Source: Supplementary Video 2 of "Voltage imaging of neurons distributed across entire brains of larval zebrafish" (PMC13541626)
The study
The authors build a fast remote-scanning light-sheet microscope to record membrane voltage from neurons across much of the brain of larval zebrafish, and examine imaging artefacts that could disturb the fluorescence traces.

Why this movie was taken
It is a control experiment on the origin of stripe-shaped artefacts that run along the light-sheet direction. One live 6 dpf larva with pan-neuronal expression of the voltage indicator Positron2-Kv (greyscale fluorescence) is shown before treatment with BDM (2,3-butanedione monoxime, used to halt heart contraction and so blood flow), after treatment, and after recovery in fresh water; the condition is printed at top left (pre-BDM, post-BDM, recovered). Frames are raw recordings without resonant scanning of the light sheet. Four planes of 30 from the same brain are side by side, labelled z = -35, -82, -128 and -170 µm. Green arrows: light sheet entering from the left. A clock in seconds is printed (0.00 s in the first frame, 9.95 s in the last); it does not count the time between conditions. Scale bar 100 µm.

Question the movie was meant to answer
Does the stripe pattern, and how it behaves over time, depend on the heartbeat and blood flow?

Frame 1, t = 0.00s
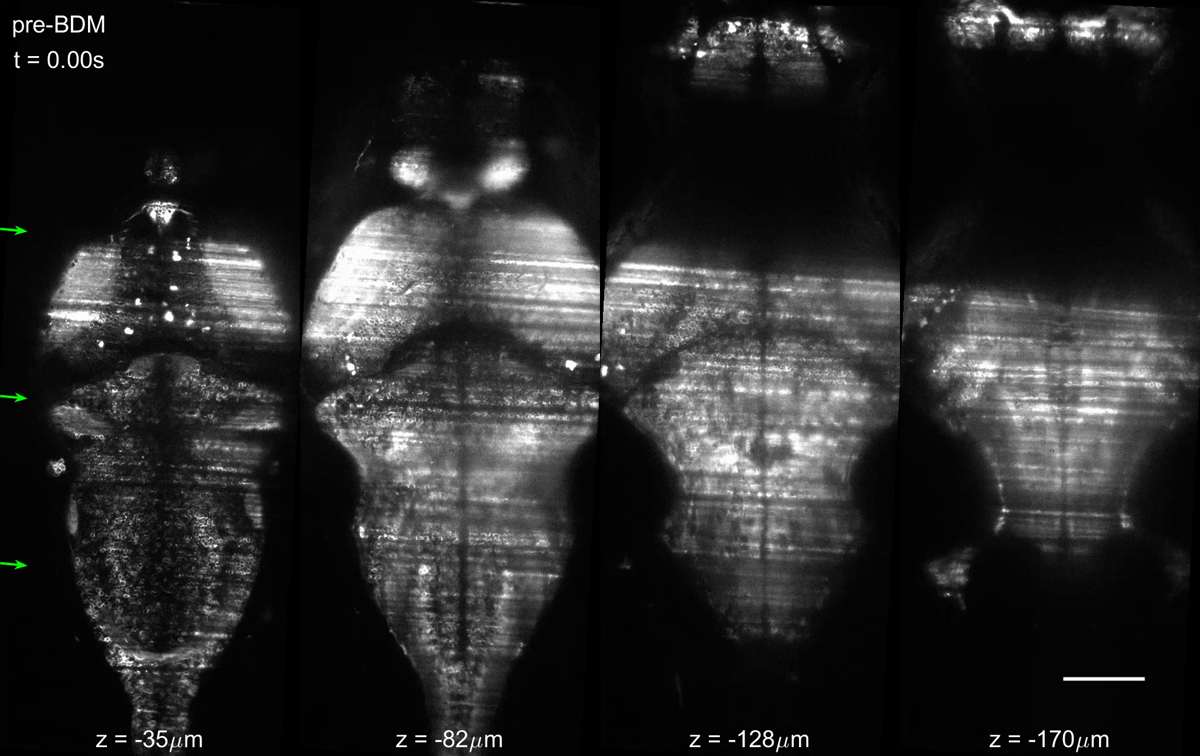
This is the brain of a live 6 dpf zebrafish larva, seen in four horizontal planes with the forebrain at the top. Its neurons express Positron2-Kv, a membrane voltage indicator; Kv motifs are generally used to concentrate such sensors at the cell body, and the ring-shaped somata in the close-up fit this. The shallow planes cut the optic tectum, cerebellum and tapering hindbrain, with paired bright nuclei, probably the habenulae, ahead of the tectum. The dark hollows beside the hindbrain are probably the ears, and the unlit zone at the front of the deeper planes is probably where the eyes lie in or near the light path.

A larval heart typically beats two to three times per second, driving red cells through head vessels and slightly pulsing the tissue. Both could bend, absorb or scatter the light sheet before it reaches neurons. BDM inhibits myosin, so it should stop the heart; larvae this small can survive for a while on oxygen diffusing through the skin.

Now the fish is untreated, and its heart presumably beats, though one frame cannot show flow. Bright and dark stripes follow the illumination across many cells and even the midline, so they reflect uneven illumination, not shared depolarization. Whether they flicker, and with what rhythm, remains to be seen.

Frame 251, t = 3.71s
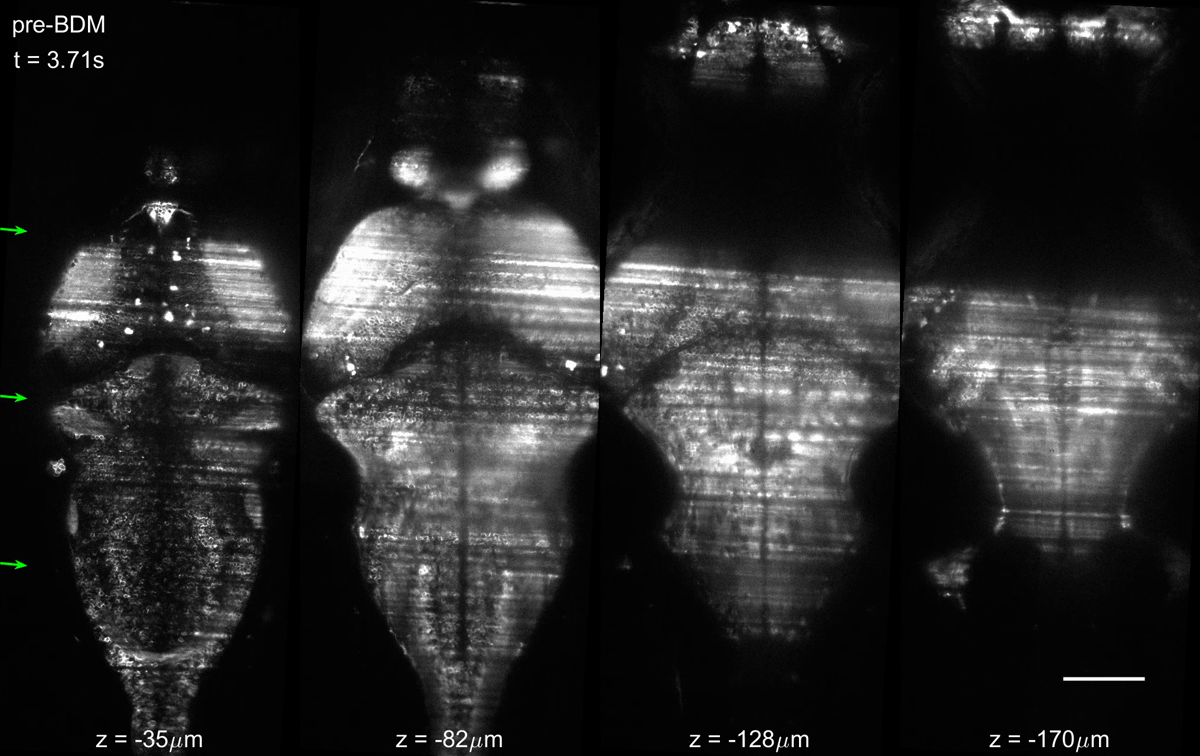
The untreated brain holds still over these 3.7 s while the light reaching its neurons keeps shifting quickly. Somata, the midline and the ear borders stay within about 0.3 µm, so no twitch or drift moved the tissue. Most stripes also keep their position, which suggests stationary obstacles, perhaps skin, pigment cells or tissue edges. On top of this fixed pattern, bands in the tectum, cerebellum, hindbrain and the tail end of the hindbrain brighten and dim, some by about 25%, then change again with no lasting trend.

Because each change runs along the beam through many neurons, it probably reflects altered illumination rather than membrane voltage. Two of the tectal bands begin inside the brain, on the lit side at 82 µm depth, and run on from there. One starts just past a dark oblique gap among the somata, roughly 20 µm long and 5 µm wide, the size of a capillary and probably an unlabelled vessel. Red cells passing through it could deflect light. In other larvae, moving red cells make light-sheet signals flicker in this way (PMC6158350).

In the flickering places brightness typically changes by 4-5% within 0.06 s, fast enough for individual passing cells.

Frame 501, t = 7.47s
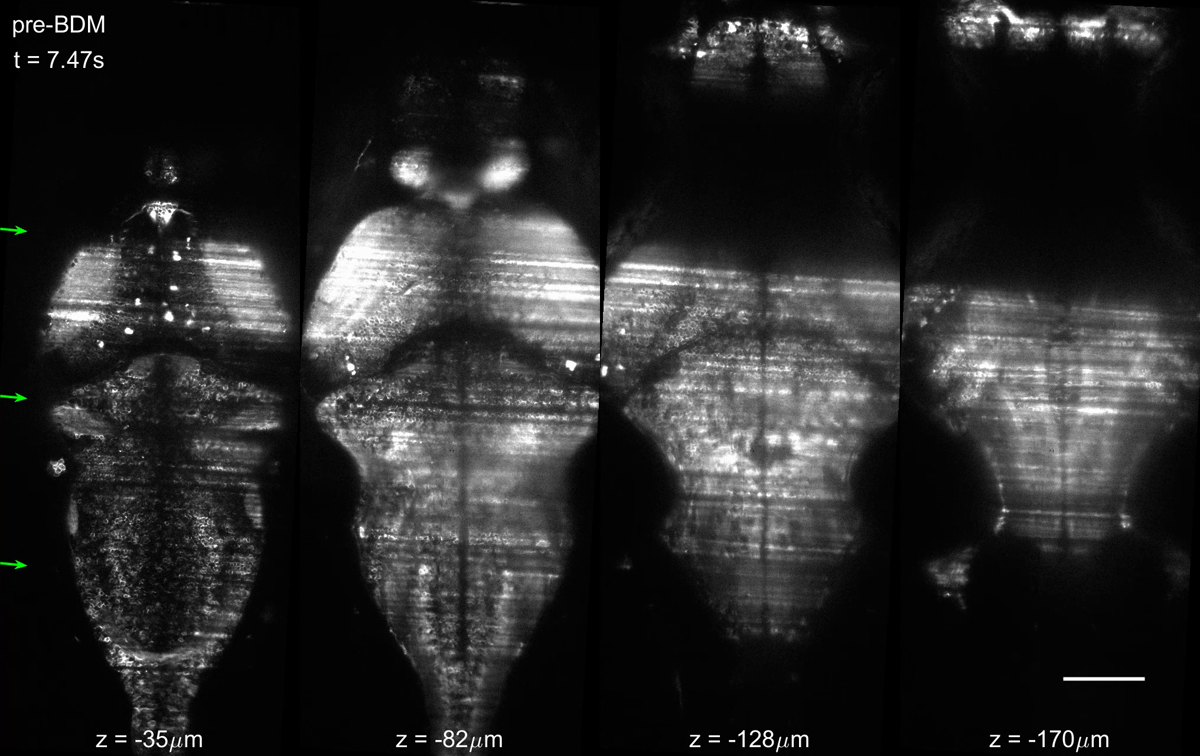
The untreated larva stays in the same state: over another 3.8 s its brain holds position, and the light reaching its neurons keeps fluctuating as strongly as before without building up or fading. The strongest bands across the tectum persist, while others there, in the cerebellum and in the hindbrain between the ears brighten, dim and change again. Average signal falls only by about 2% over the whole untreated recording, so bleaching is not the cause.

Neighbouring bands often move in opposite directions: one brightens as the next, a few micrometres away, dims. The beam is therefore mostly being redirected between neurons rather than absorbed. Red cells, which differ from plasma in refractive index, would probably act in this way as they pass; growing or migrating tissue should instead shift the bands progressively.

The likely capillary in the tectum on the lit side remains a point from which flicker spreads, though no individual blood cell is resolved. Small movements of skin or water remain possible, but they should disturb the light before it enters the brain, not partway through. This untreated stretch is the baseline for judging whether BDM quiets the flicker.

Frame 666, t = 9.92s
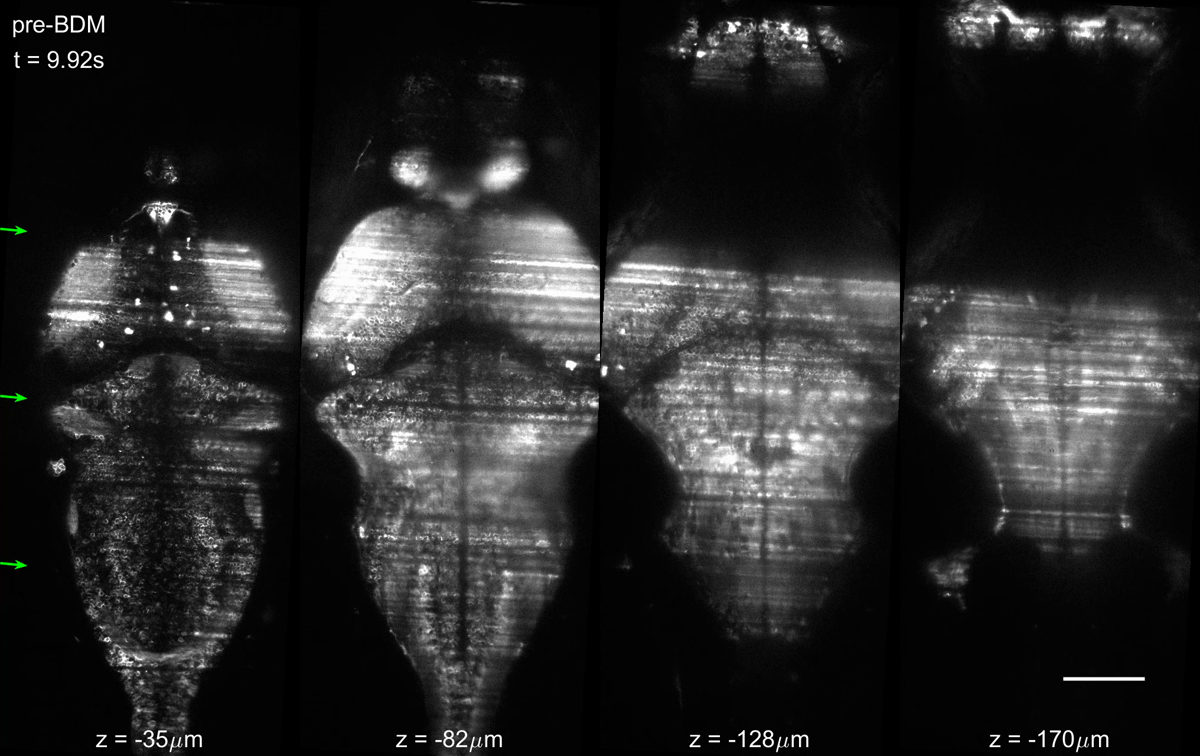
The untreated larva ends its baseline as it began: the brain stays in place while the light reaching its neurons flickers. The strong tectal bands persist, and others in the tectum, cerebellum and hindbrain brighten or dim without a lasting trend. Over the whole baseline about 7% of the lit brain varied by more than 5% (standard deviation), whereas the paired nuclei ahead of the tectum, probably the habenulae, varied by under 1%. This unevenness argues against fluctuating laser power, which should affect all regions together, and favours local disturbances in the beam path. Passing red cells remain a plausible but unproven cause.

The bands follow no shared rhythm in the typical range of a larval heartbeat. That does not exclude blood flow, because cells enter small vessels irregularly and each vessel disturbs its own band.

For the neurons, the danger is false synchrony. Voltage indicators generally change brightness by only a few percent to tens of percent, so a flickering stripe could make unrelated cells along it appear to depolarize together, and cells in the next stripe appear to hyperpolarize. If blood flow is responsible, BDM should quiet the flicker but leave the fixed bands.

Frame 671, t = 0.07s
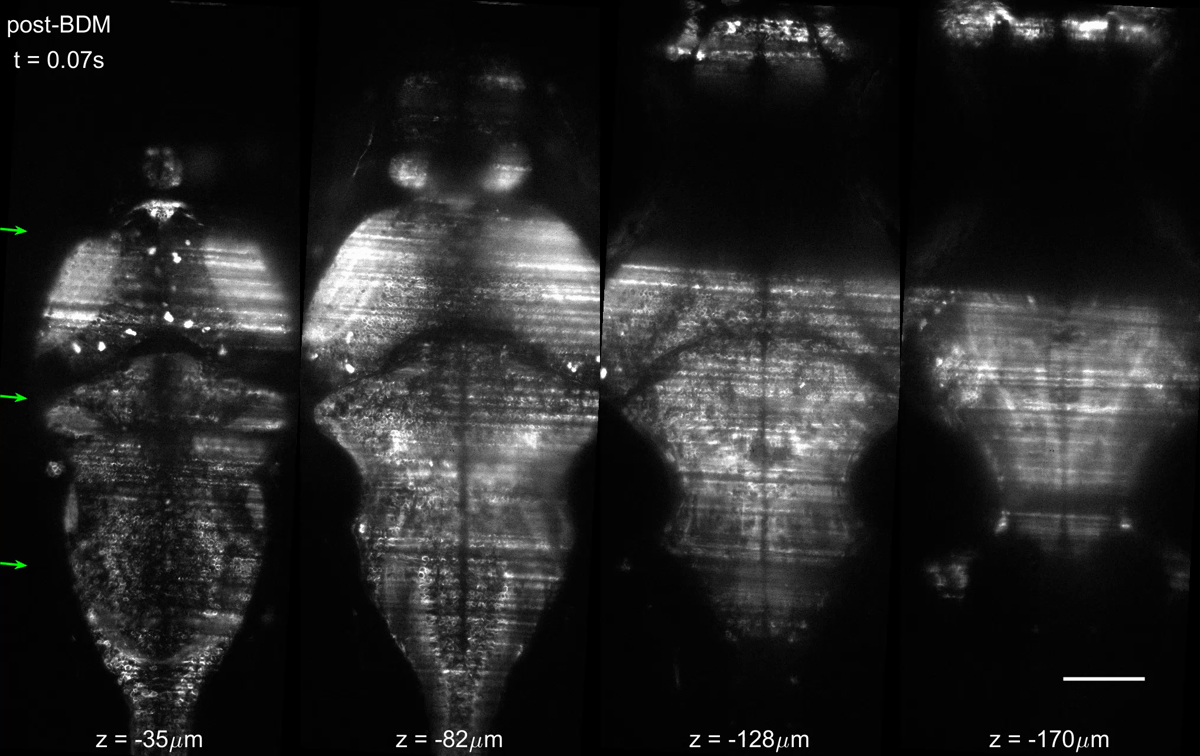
The larva has now been treated with BDM, which should have stopped its heart by blocking the myosin that drives contraction, though the heart is not in view. Stripes still cross the tectum, cerebellum and hindbrain, so striping as such does not appear to need a beating heart. Skin, pigment and other tissue still refract and absorb the beam, and stalled red cells could cast fixed shadows.

The bands are arranged differently, however, and a cell cluster ahead of the tectum shows more fully in the shallowest plane. The brain has moved by only 1-2 µm within the plane, but different somata come into view, so depth or tilt has probably changed too. The new pattern therefore cannot be credited to lost flow alone. Most bright cells over the tectum are still in place; a few near its midline and rear border appear or dim, as a small depth change would cause. The dark gap in the lit-side tectum, probably a capillary, is also much less distinct, either for the same reason or because the vessel has narrowed without flow.

Within 0.06 s the bands barely change, by about 0.6%, where the same places changed by 2-4% in such a step before treatment. The flicker already seems to have gone, though one step is little evidence.

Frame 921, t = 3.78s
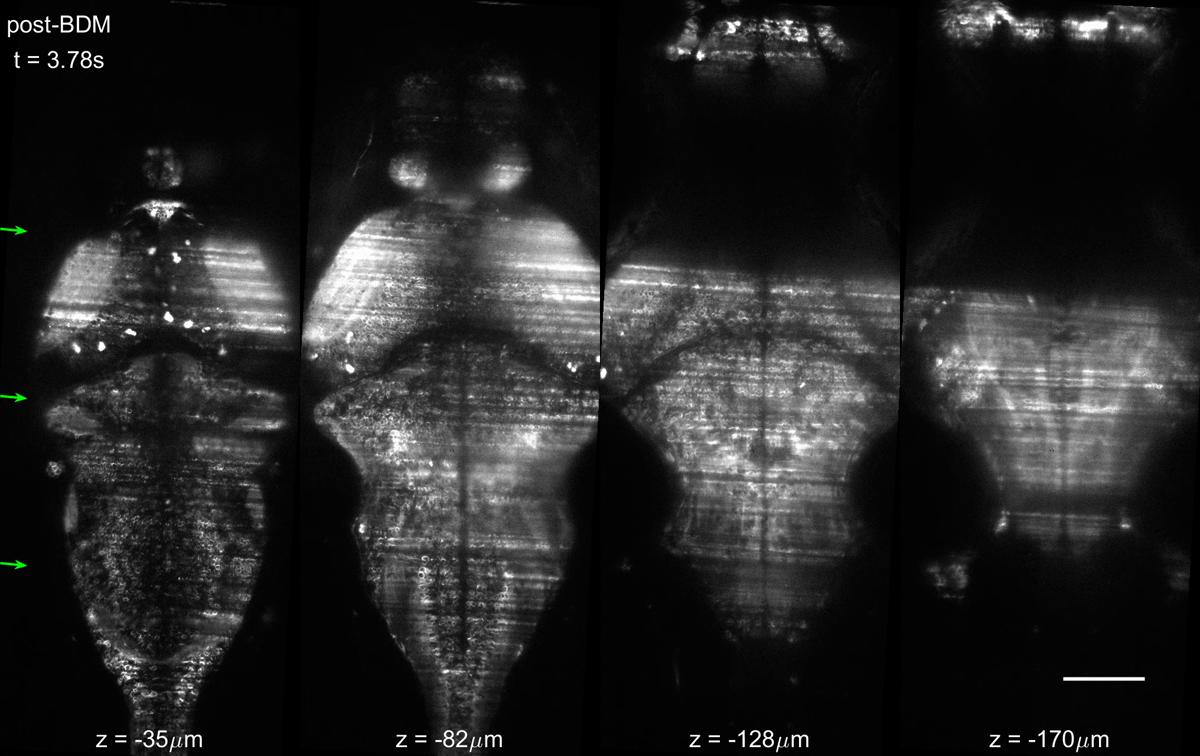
With its heart presumably stopped by BDM, the larva now lets light reach its neurons in an almost frozen pattern. Over 3.7 s the bands across the tectum, cerebellum and hindbrain keep their positions and nearly the same brightness, with little of the waxing and waning seen before treatment. The fixed bands remain, so they probably come from stationary skin, pigment or tissue, or from stalled blood cells, while the flicker seems to need something that BDM stops.

Moving red cells are the leading candidate, but the drug also inhibits skeletal-muscle myosin and so could remove vessel pulsation and tiny muscle movements as well. It can affect ion channels too, yet altered neuronal firing would not explain the loss of changes running along the beam through unrelated cells. The bright cells near the rear tectal border stay put, but microglia usually move over minutes, so their identity stays open. Recovery in fresh water should show whether the flicker returns.

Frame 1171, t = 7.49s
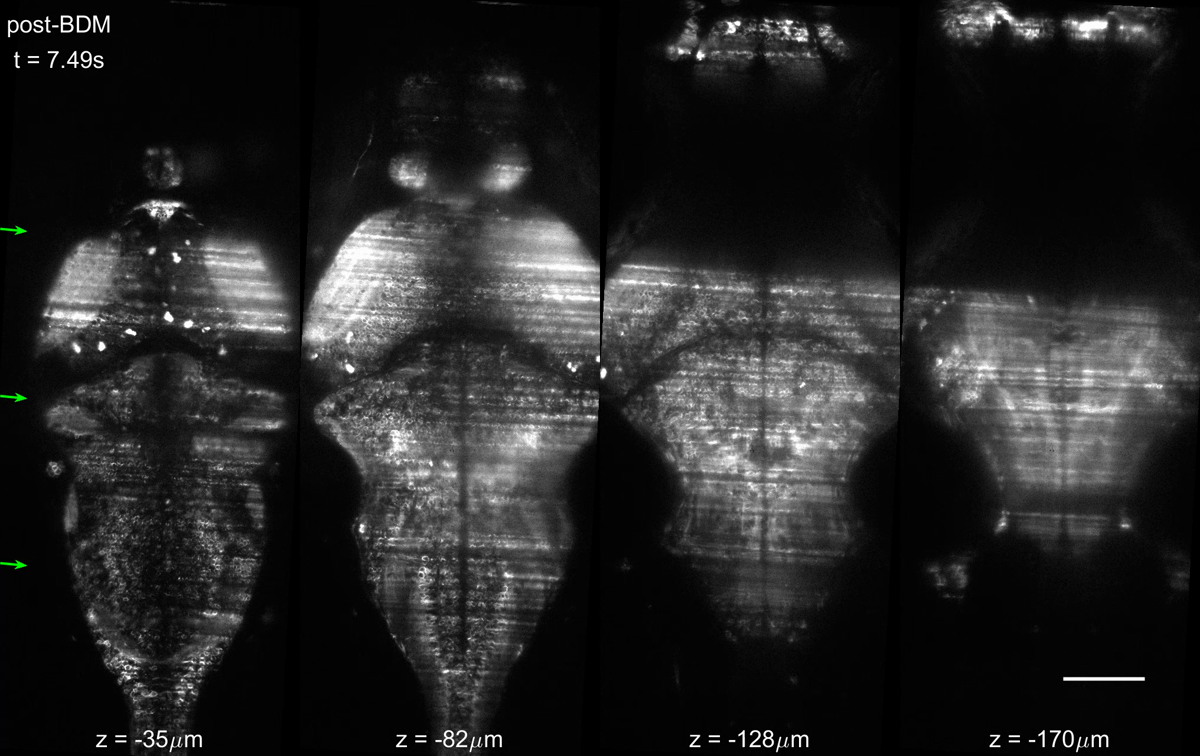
The BDM-treated larva stays optically still: over another 3.7 s, the bands across its tectum, cerebellum and hindbrain keep their places and almost the same brightness. The quiet has now lasted about 7.4 s, long enough for some 15 to 20 beats of a typical untreated larval heart, so a chance lull between disturbances is less likely. Somata, the midline and the ear borders also hold still, so the tissue is neither twitching nor sagging detectably.

The fixed bands neither drift nor fade, as expected if their sources are anchored in skin, pigment or brain tissue; red cells stalled in vessels would look the same. The stillness does not show that the neurons are silent, because spikes last milliseconds and change the indicator's brightness too little to judge by eye in raw frames. Loss of blood flow remains the simplest explanation, though BDM's effect on other muscle is still not excluded.

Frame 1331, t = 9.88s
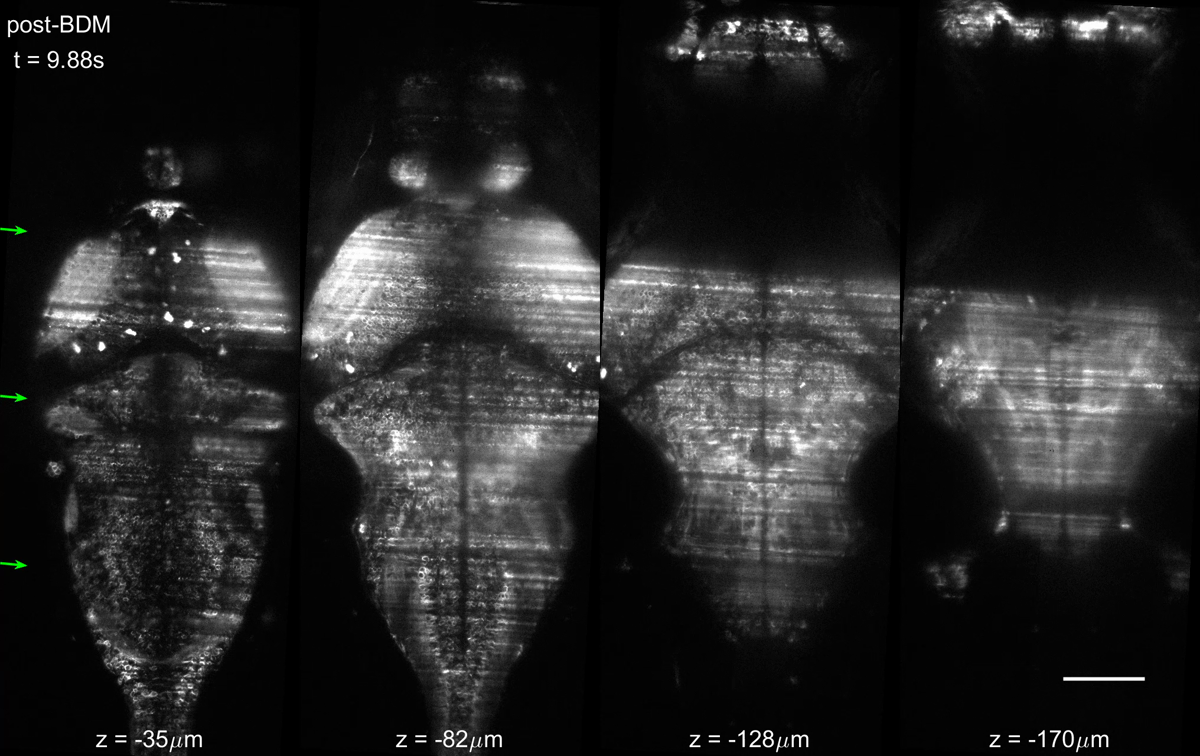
The BDM-treated larva finishes its recording as quiet as before: over the last 2.4 s, the bands crossing its tectum, cerebellum and hindbrain hold their places and brightness at all four depths, and the somata between them stay put. In places that varied by about 5% before treatment, brightness now varies by about 0.6%, no more under BDM at the end than at the start. The tail end of the hindbrain, where the shallow planes flickered hard, is quiet too. Both recordings have the same frame spacing, so the contrast does not come from how they were sampled. It fits a beam path in which nothing is moving any more, as expected if red cells have stopped in their vessels.

One alternative remains. The brain sat slightly differently after treatment, so the beam might now miss a vessel that disturbed it before. That would have to happen at every flickering site and depth at once, which is unlikely for a shift of 1-2 µm. Recovery in fresh water is the useful test: as BDM washes out and the heart presumably restarts, returning flicker would favour blood flow, or at least a reversible muscle-driven motion.

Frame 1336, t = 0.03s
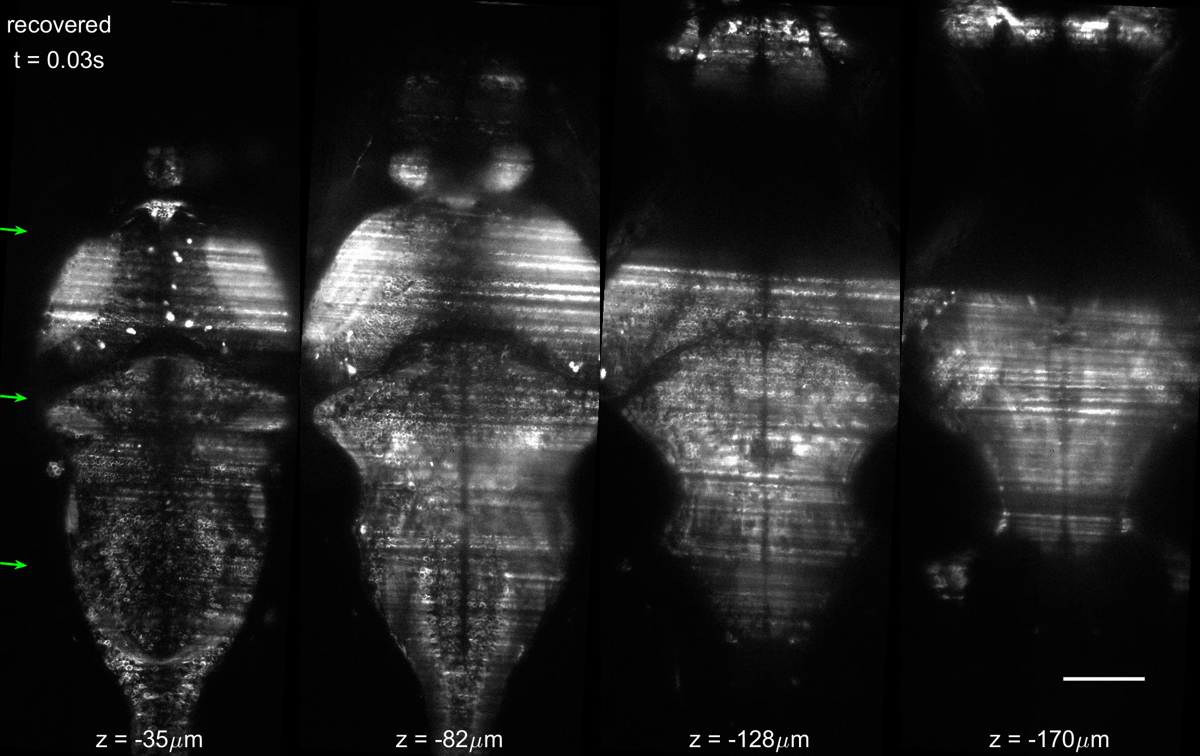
The larva has now recovered in fresh water. As BDM washes out, myosin should work again and the heart should restart, but a single recovered moment cannot show flow or flicker. The labelled neurons remain bright and the brain's outline looks intact, with no obvious swelling or collapse after treatment.

Stripes still cross all four planes, but they are rearranged, with sharper bands over the tectum farther from the light source. Resumed flow could contribute, yet slight changes in depth, skin or posture during the unrecorded wash are at least as likely. The brain lies within about 1 µm of its BDM position and shows much the same somata. Returning flicker would therefore be harder to blame on a changed beam path.

The dark gap in the lit-side tectum, probably a capillary, is distinct again although the somata around it closely match those seen under BDM. A vessel refilled by restarted flow would look like this, but a small depth change is not excluded.

Most bright cells near the tectal midline and rear border keep their places to within about 3 µm and differ mainly in brightness. This argues against roaming microglia. Brain lymphatic endothelial cells, which form a loop over the tectum by 5 days and stop migrating (PMC8067019), are a better guess.

